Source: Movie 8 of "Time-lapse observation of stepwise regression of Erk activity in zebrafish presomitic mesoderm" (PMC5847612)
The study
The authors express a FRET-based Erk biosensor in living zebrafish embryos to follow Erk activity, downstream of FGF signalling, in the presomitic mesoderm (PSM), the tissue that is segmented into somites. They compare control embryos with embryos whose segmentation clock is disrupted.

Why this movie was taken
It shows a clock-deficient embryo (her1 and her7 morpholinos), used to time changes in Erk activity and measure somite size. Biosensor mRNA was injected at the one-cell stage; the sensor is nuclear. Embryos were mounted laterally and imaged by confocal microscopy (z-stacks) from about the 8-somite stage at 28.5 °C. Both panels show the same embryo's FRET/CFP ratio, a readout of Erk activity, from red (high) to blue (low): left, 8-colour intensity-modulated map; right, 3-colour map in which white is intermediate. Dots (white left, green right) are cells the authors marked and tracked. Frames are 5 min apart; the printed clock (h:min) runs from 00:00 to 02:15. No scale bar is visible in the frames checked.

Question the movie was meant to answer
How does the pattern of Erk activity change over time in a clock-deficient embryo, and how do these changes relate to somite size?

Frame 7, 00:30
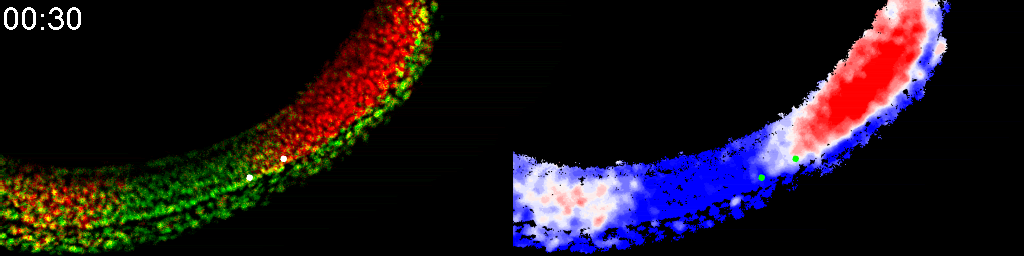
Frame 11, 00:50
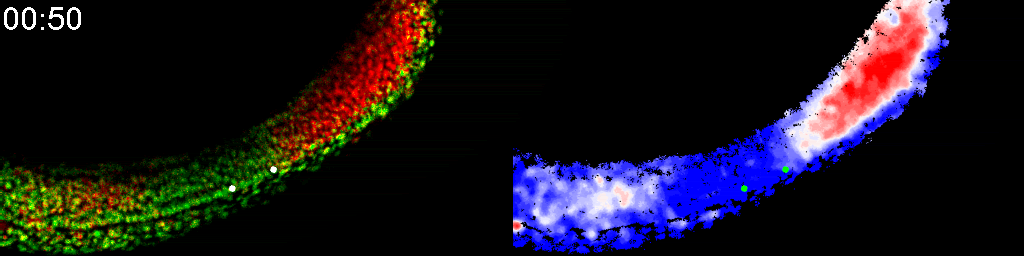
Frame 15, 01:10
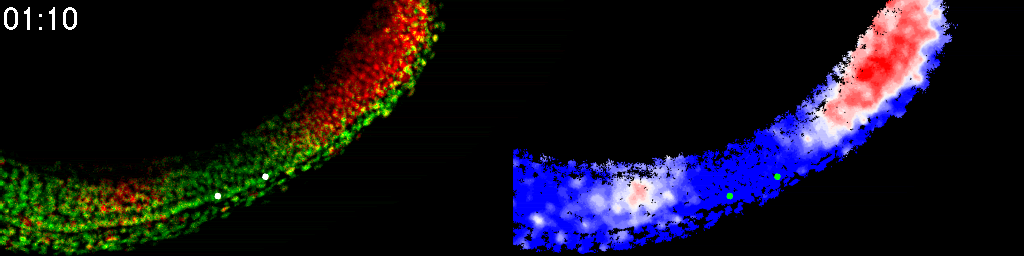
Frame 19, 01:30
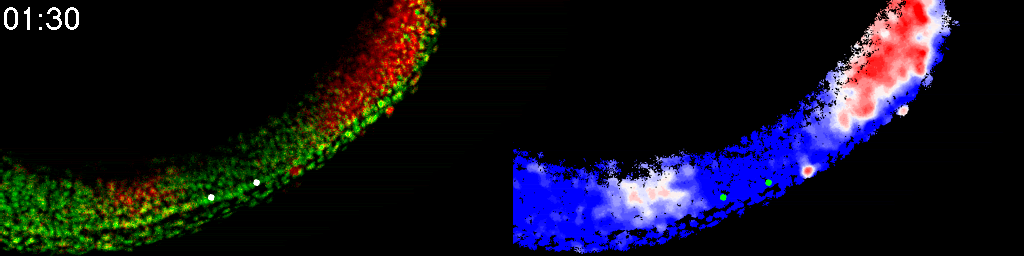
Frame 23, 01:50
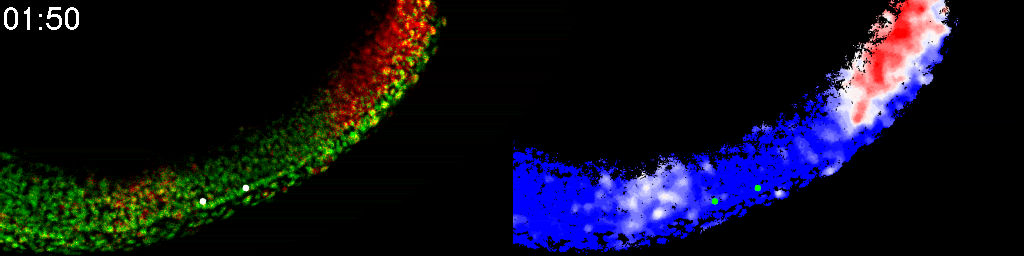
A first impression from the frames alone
The future somite lengthens after Erk shutdown, then shortens again. The two marked cells do not drift as a rigid pair. By my estimate their separation grows by about a third between 00:30 and 01:05-01:10, stays near that maximum until about 01:20-01:25, and returns close to its starting value by 01:45-01:55. The headward cell runs ahead first, mostly 00:45-01:05. It then slows while the tailward cell keeps a steadier pace and catches up. A cohort that has just lost Erk may therefore be stretched along the axis and then compact, perhaps as it condenses or epithelialises. If so, somite length depends on mechanics after the Erk boundary as well as on the distance the border moved, which matters when border timing is compared with final size. The notes mention only drift. The frames show the separation of the two dots; the mechanical reading is inference.

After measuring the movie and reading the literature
Future somite's stretch and recoil is not tissue-wide
Two tracked cells at the edge of a forming zebrafish somite drift apart and come back together, but the other two tracked pairs across the same somite and the tissue beside the marks do not, so in this embryo the somite as a whole does not stretch and recoil.

Limits first. The marks cannot be checked against 3D nuclei, there is one clock-deficient embryo with tracks, and the cause of the excursion is inferred.

In this embryo the authors marked two cells that met the Erk border 20 minutes apart and used their final distance as the size of the somite between them. The first reader saw the marks move apart and come together, which is correct: 38.9 px at 00:30, 50.7-51.8 px over 01:05-01:20, 40.0 px at 01:55. The head mark runs ahead at 4.56 px per frame, then slows to 1.72.

The proposed meaning, a cohort stretched after losing Erk activity and then compacting, is not supported. Movie 6 follows the same somite with three pairs, of which this is one. Neither of the other two follows it (0 of 2). The middle pair rises slowly from 39.5 to 43 px, holds, and ends at 46.3. The top pair is at 33-34 px near the bottom pair's maximum and is longest at the end. I then measured nuclear texture on the paraxial side of each bottom mark alone. It moves at 2.4, 2.3 and 2.4 px per frame beside the head mark and 2.3, 2.4 and 2.4 beside the tail mark, so the tissue next to the two marks keeps its length while the marks part and close. Imposed shifts were recovered.

The marks lie at the dorsal edge of the paraxial mesoderm, where flow switches from headward to tailward, the dorsal side being presumably notochord and neural tube. Tracking was by hand at 10x, marks are repeated between frames, and others jump 7-8 px. I infer placement or identity errors.

Evidence against that cause: the one-sided texture agrees with the bottom marks in 14 and 15 of 21 steps, no worse than for the top marks; and in the control embryo 1 of 3 pairs, the top one, has a smaller rise and fall, 40.8 to 48.1 to 41.3 px, away from the interface. So single pair distances wander by up to a fifth even in a control, by error or by real cell rearrangement. I cannot separate these, and put real single-cell movement at about 21%.

The paper says boundary cells keep similar spacing in controls and reports final size only; Figs 3-6 and S2 show no separation curve. Photolabelling elsewhere found little deformation of the anterior PSM. What remains is a caution about reading strain from one pair. At 02:15 the three pairs agree, 42.6-46.3 px.

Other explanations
1. Whole-somite stretch then recoil (about 3%). For: the bottom pair's plateau lasts several frames; 1 of 3 control pairs has a smaller rise and fall. Against: 0 of 2 other pairs in this embryo; adjoining tissue moves at equal speed at both ends; texture-tracked middle points stay at 39.5-41.9 px.
2. Real movement of single cells relative to their neighbours, beside the axial tissue or by ordinary cell rearrangement (about 21%). For: a sharp velocity step near the marks; a control top pair that also wanders by 18%, suggesting pair distances vary in either embryo; one-sided agreement no worse than for the top marks. Against: jumps and repeated marks; slip against the tailward-moving axial tissue should slow, not speed up, the head cell. Would be settled by 3D nuclear tracks.
3. Drift, rotation or projection change of the embryo (about 1%). Against: it would move three neighbouring pairs together.

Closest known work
Nearest opened: PMC7612712 (passages): photolabelled stripes in the anterior PSM of zebrafish show very little deformation over two hours, past the 16-somite stage. Same: no marked length change of tissue ahead of segmentation. Differs: not clock-deficient, not timed to Erk, later stage.
PMC5847612 (source, opened): the same tracks; asserts similar spacing in controls; no separation curve.
PMC8327291 (passages): anterior notochord moves tailward relative to somites and neural tube in embryos entering post-tailbud stages; same sense as the velocity step here, later stage.
PMC7108867 (passages): shear stress at the neural tube-paraxial mesoderm interface at 12-14 somites, discussed for neural tube convergence, not axial sliding.
PMC12633790 (abstract only, not opened): adhesion and PSM solidification.
Left as new: only the caution that one pair's intermediate distance is a poor measure of tissue strain.

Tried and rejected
My earlier statement that the control shows no such course was too strong: its top pair has a smaller one. My earlier use of 11/21 and 4/21 agreement as evidence against the bottom marks is withdrawn in favour of the one-sided test. Texture tracking from the bottom starting points gave 36-44.5 px without a plateau at 51, but its windows straddle two tissues. Top-row texture tracking fails late in the small window (41.8 to 31.2 px). In a check top-mark texture is noisy (interval 2, head side 0.7 against mark 3.7 with the one-sided window, 2.2 with the centred one), and the control middle tail mark disagrees early (2.6 against -0.3 centred, 1.4 one-sided). The control bottom pair could be linked in Movie 4 only from about 01:25; Movie 7 supplied the rest. Movie 5 was only viewed.

